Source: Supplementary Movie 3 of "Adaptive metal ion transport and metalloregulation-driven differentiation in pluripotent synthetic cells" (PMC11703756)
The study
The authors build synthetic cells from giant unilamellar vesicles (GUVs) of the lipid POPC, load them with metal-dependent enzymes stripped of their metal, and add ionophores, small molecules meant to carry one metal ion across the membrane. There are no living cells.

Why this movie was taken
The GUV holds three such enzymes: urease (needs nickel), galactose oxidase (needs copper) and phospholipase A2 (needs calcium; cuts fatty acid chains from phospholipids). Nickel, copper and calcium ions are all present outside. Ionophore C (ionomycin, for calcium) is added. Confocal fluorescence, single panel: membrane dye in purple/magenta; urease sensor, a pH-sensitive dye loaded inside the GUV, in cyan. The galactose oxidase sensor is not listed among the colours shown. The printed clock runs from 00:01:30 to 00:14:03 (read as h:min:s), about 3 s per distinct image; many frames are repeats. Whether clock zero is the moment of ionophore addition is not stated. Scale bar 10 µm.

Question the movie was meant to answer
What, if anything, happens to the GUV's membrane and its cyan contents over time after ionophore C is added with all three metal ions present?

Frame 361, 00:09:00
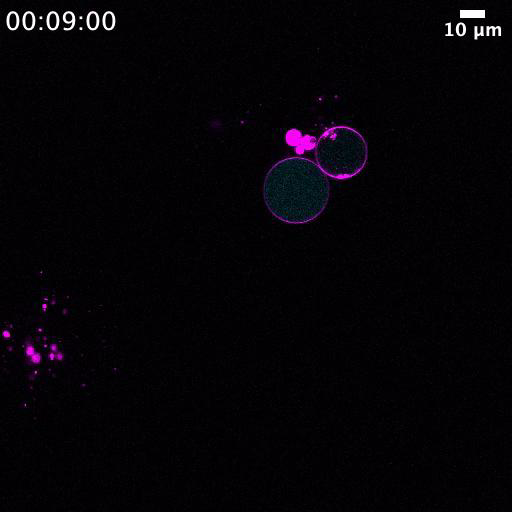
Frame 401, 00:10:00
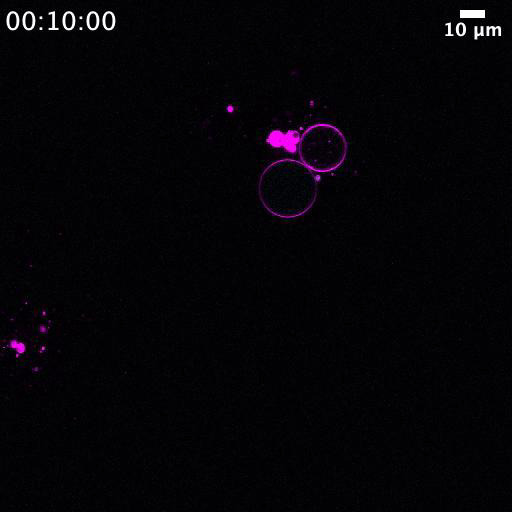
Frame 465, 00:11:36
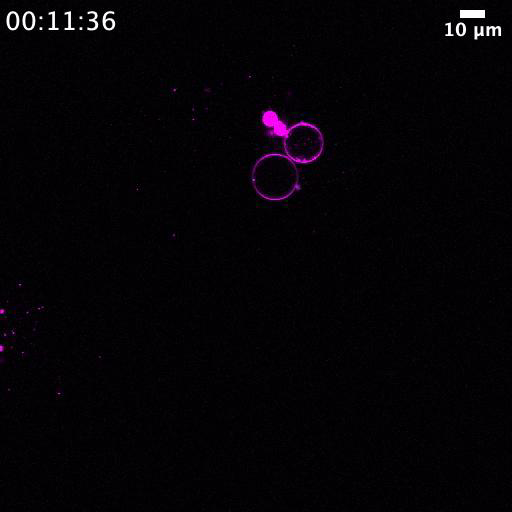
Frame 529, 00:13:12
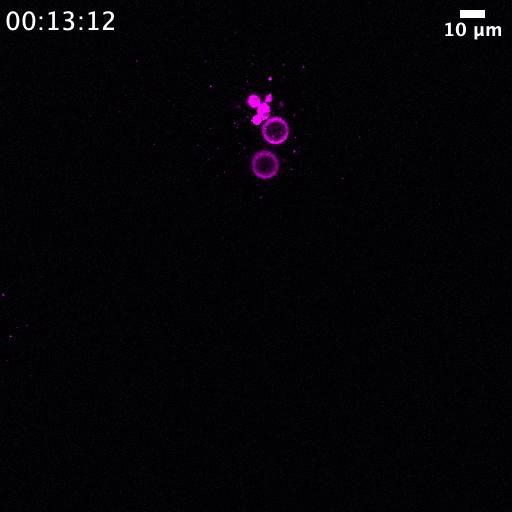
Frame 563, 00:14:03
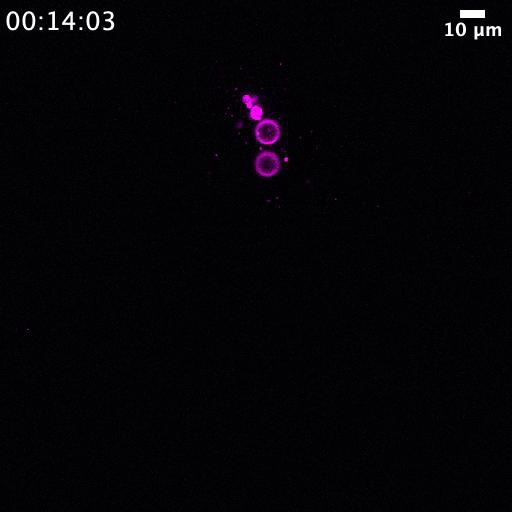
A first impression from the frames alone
Leaky vesicles shrink as spheres with nearly constant area loss per second. Seen: the main body goes from about 23 to 18 to 11 µm and the partner from 18.5 to 15.5 to 11 µm between 10:00, 11:36 and 13:12, both staying round. Treated as spheres, the main body loses about 6-7 µm² per second and the partner about 3-4, each nearly steady as area falls. Rates proportional to remaining area would slow instead. Inference: a fixed amount of active phospholipase or a fixed removal capacity sets the pace. Shrinking membrane presumably keeps tension high and expels solution through resealing pores. The last part of the main-body trend is weakened by blur. The background predicts lipid cutting but not this quiet shrinkage at constant rate.

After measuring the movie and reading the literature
Leaky vesicle pair shrinks steadily, then stalls
In one movie, a lipid vesicle carrying a lipid-cutting enzyme and its attached partner stayed round and lost membrane at a roughly steady rate for about four minutes after becoming leaky, then nearly stopped shrinking at about 10 µm across before disappearing.

The tests that would settle the cause cannot be run here: there is no inactive-enzyme movie, calcium chelation, z-stack or tension measurement. What follows is one linked pair in one movie, and 0 of 4 measured vesicles in Movie 2 behave this way.

The vesicle carries an enzyme that cuts membrane lipids once calcium enters. By about 10:00 its cyan contents have leaked out. Do it and its partner then shrink as quiet spheres at constant area loss, set by a fixed amount of enzyme?

The shrinkage is real in 2 of 2 bodies. Circle fits show the main body going from 26 to 14.5 µm by 12:24 and the partner from 20 to 13 µm, both round. Rims are sharp until about 11:30, so a moving focal plane cannot explain it. Treated as spheres, the main body loses about 7 µm² per second and the partner about 4, and raw fits favour constant area loss over exponential decay.

The evidence against a strict law is substantial. Local rates range from 5.7 to 9.8 in the main body and 1.3 to 7.4 in the partner. From about 11:40 the rim broadens more than threefold, then partly recovers with a larger diameter, so part of the late fall is optical. A section correction with 1.2 µm axial blur keeps the verdict. With 0.8 µm, an equally good fit, the main body to 12:30 cannot separate constant area, constant radius or exponential loss.

The pace also ends. Extrapolation predicts disappearance at 14.2 and 14.9 min; instead both nearly stall near 10 µm. The main body is lost at about 16:00, and the partner is still a ring at 17:30. The first reader's window stopped before this.

The likeliest cause is loss of enzyme-cut lipid. Dye per area rises about 3-fold and 1.7-fold, which favours selective lipid loss, yet most dye disappears too, so some shedding is likely. Bound enzyme at its initial velocity would give a steady phase then a plateau, as bulk work shows. Main-body area was already falling before leakage finished, so leakage is not clearly the trigger. Tension and resealing pores are untested.

In Movie 2, with the same enzyme, vesicles hold their size, and one was followed to collapse within a minute.

The paper reports lysis and plots area loss (Figs 2f, S6c, S9f), and shows this experiment in Figs 3f and S10, without the time course described here. Shrinkage of giant vesicles by a membrane-active agent is known. I score this as a modest new case.

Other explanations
1) Section shift instead of shrinkage. FOR: late rim blur, partial rebound at 15:06. AGAINST: sharp rims from 9:00 to about 11:30 while diameter falls 26 to 18 µm. Whole explanation <5%; distortion after about 11:40 about 90%.
2) Removal limit (products leaving to the bath or attached clump). A diffusion-limited sphere also loses area linearly. AGAINST: simple diffusion predicts equal dA/dt for both bodies; they differ about 1.8-fold. About 20%.
3) Constant radius loss or a varying rate that looks linear. FOR: model comparison with 0.8 µm blur, varying window rates. About 35%.
4) Shedding of membrane or transfer to the clump. FOR: debris throughout; 55-65% of dye is lost. AGAINST: shedding alone keeps dye per area constant, but it rises. Main route about 25%.
5) Osmotic deflation. AGAINST: it keeps area constant and gives flaccid shapes. <5%.
6) Ionomycin, metals or light without PLA2: not testable here. About 10%.
These overlap and are not meant to sum to 100%.

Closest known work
Nearest: PMC11703756 (source; opened): same experiment, reports and plots area loss and lysis. Left as new: the single-pair time course, the near-linear phase, the stall and the dye rise.
PMC3705284 (opened, passages): melittin 'phased shrinkage' of giant liposomes to a small bright particle. Same: giant vesicles shrink to a remnant. Differs: peptide, surface particles, no area-rate law in passages read.
PMC2365326 (opened, passages): PLA2 scooting-mode kinetics; same idea of bound enzyme, differs in bulk assay without imaging.
PMC10342369 (opened, passages): bulk sPLA2 on POPC vesicles, linear initial rate then plateau; differs in fluorogenic bulk assay.
PMC11395447 (opened, passages): POPC PLA2 assay, no giant vesicles.
PMC9208007, PMC6733941 (abstracts only): detergent solubilisation of single sub-micron vesicles.
Lead from memory, not found in the ten searches: 1990s microinjection of PLA2 into giant vesicles with size decrease. Shrinkage by PLA2 itself is therefore not claimed as new.

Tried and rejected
Focus as the whole cause: rejected for 9:00-11:30, accepted as a later distortion. Exponential area loss: worst in raw fits over the full shrinking phase and with 1.2 µm blur, but not separable for the main body to 12:30 with 0.8 µm blur. Strictly constant rate to the end: rejected, both outlive the extrapolated end. No single law was fitted to shrinkage plus stall together. Frame repeats: decoded every-second frames are all distinct. Blur below 0.8 or above 1.6 µm: poorer fits. Remnant size depends on assumed blur (about 9-10 or 10-11.5 µm). Dye rise could be inflated by depth or display scaling; saturated clumps cannot serve as control. Scripts in checks failed and were rerun (23, 24).

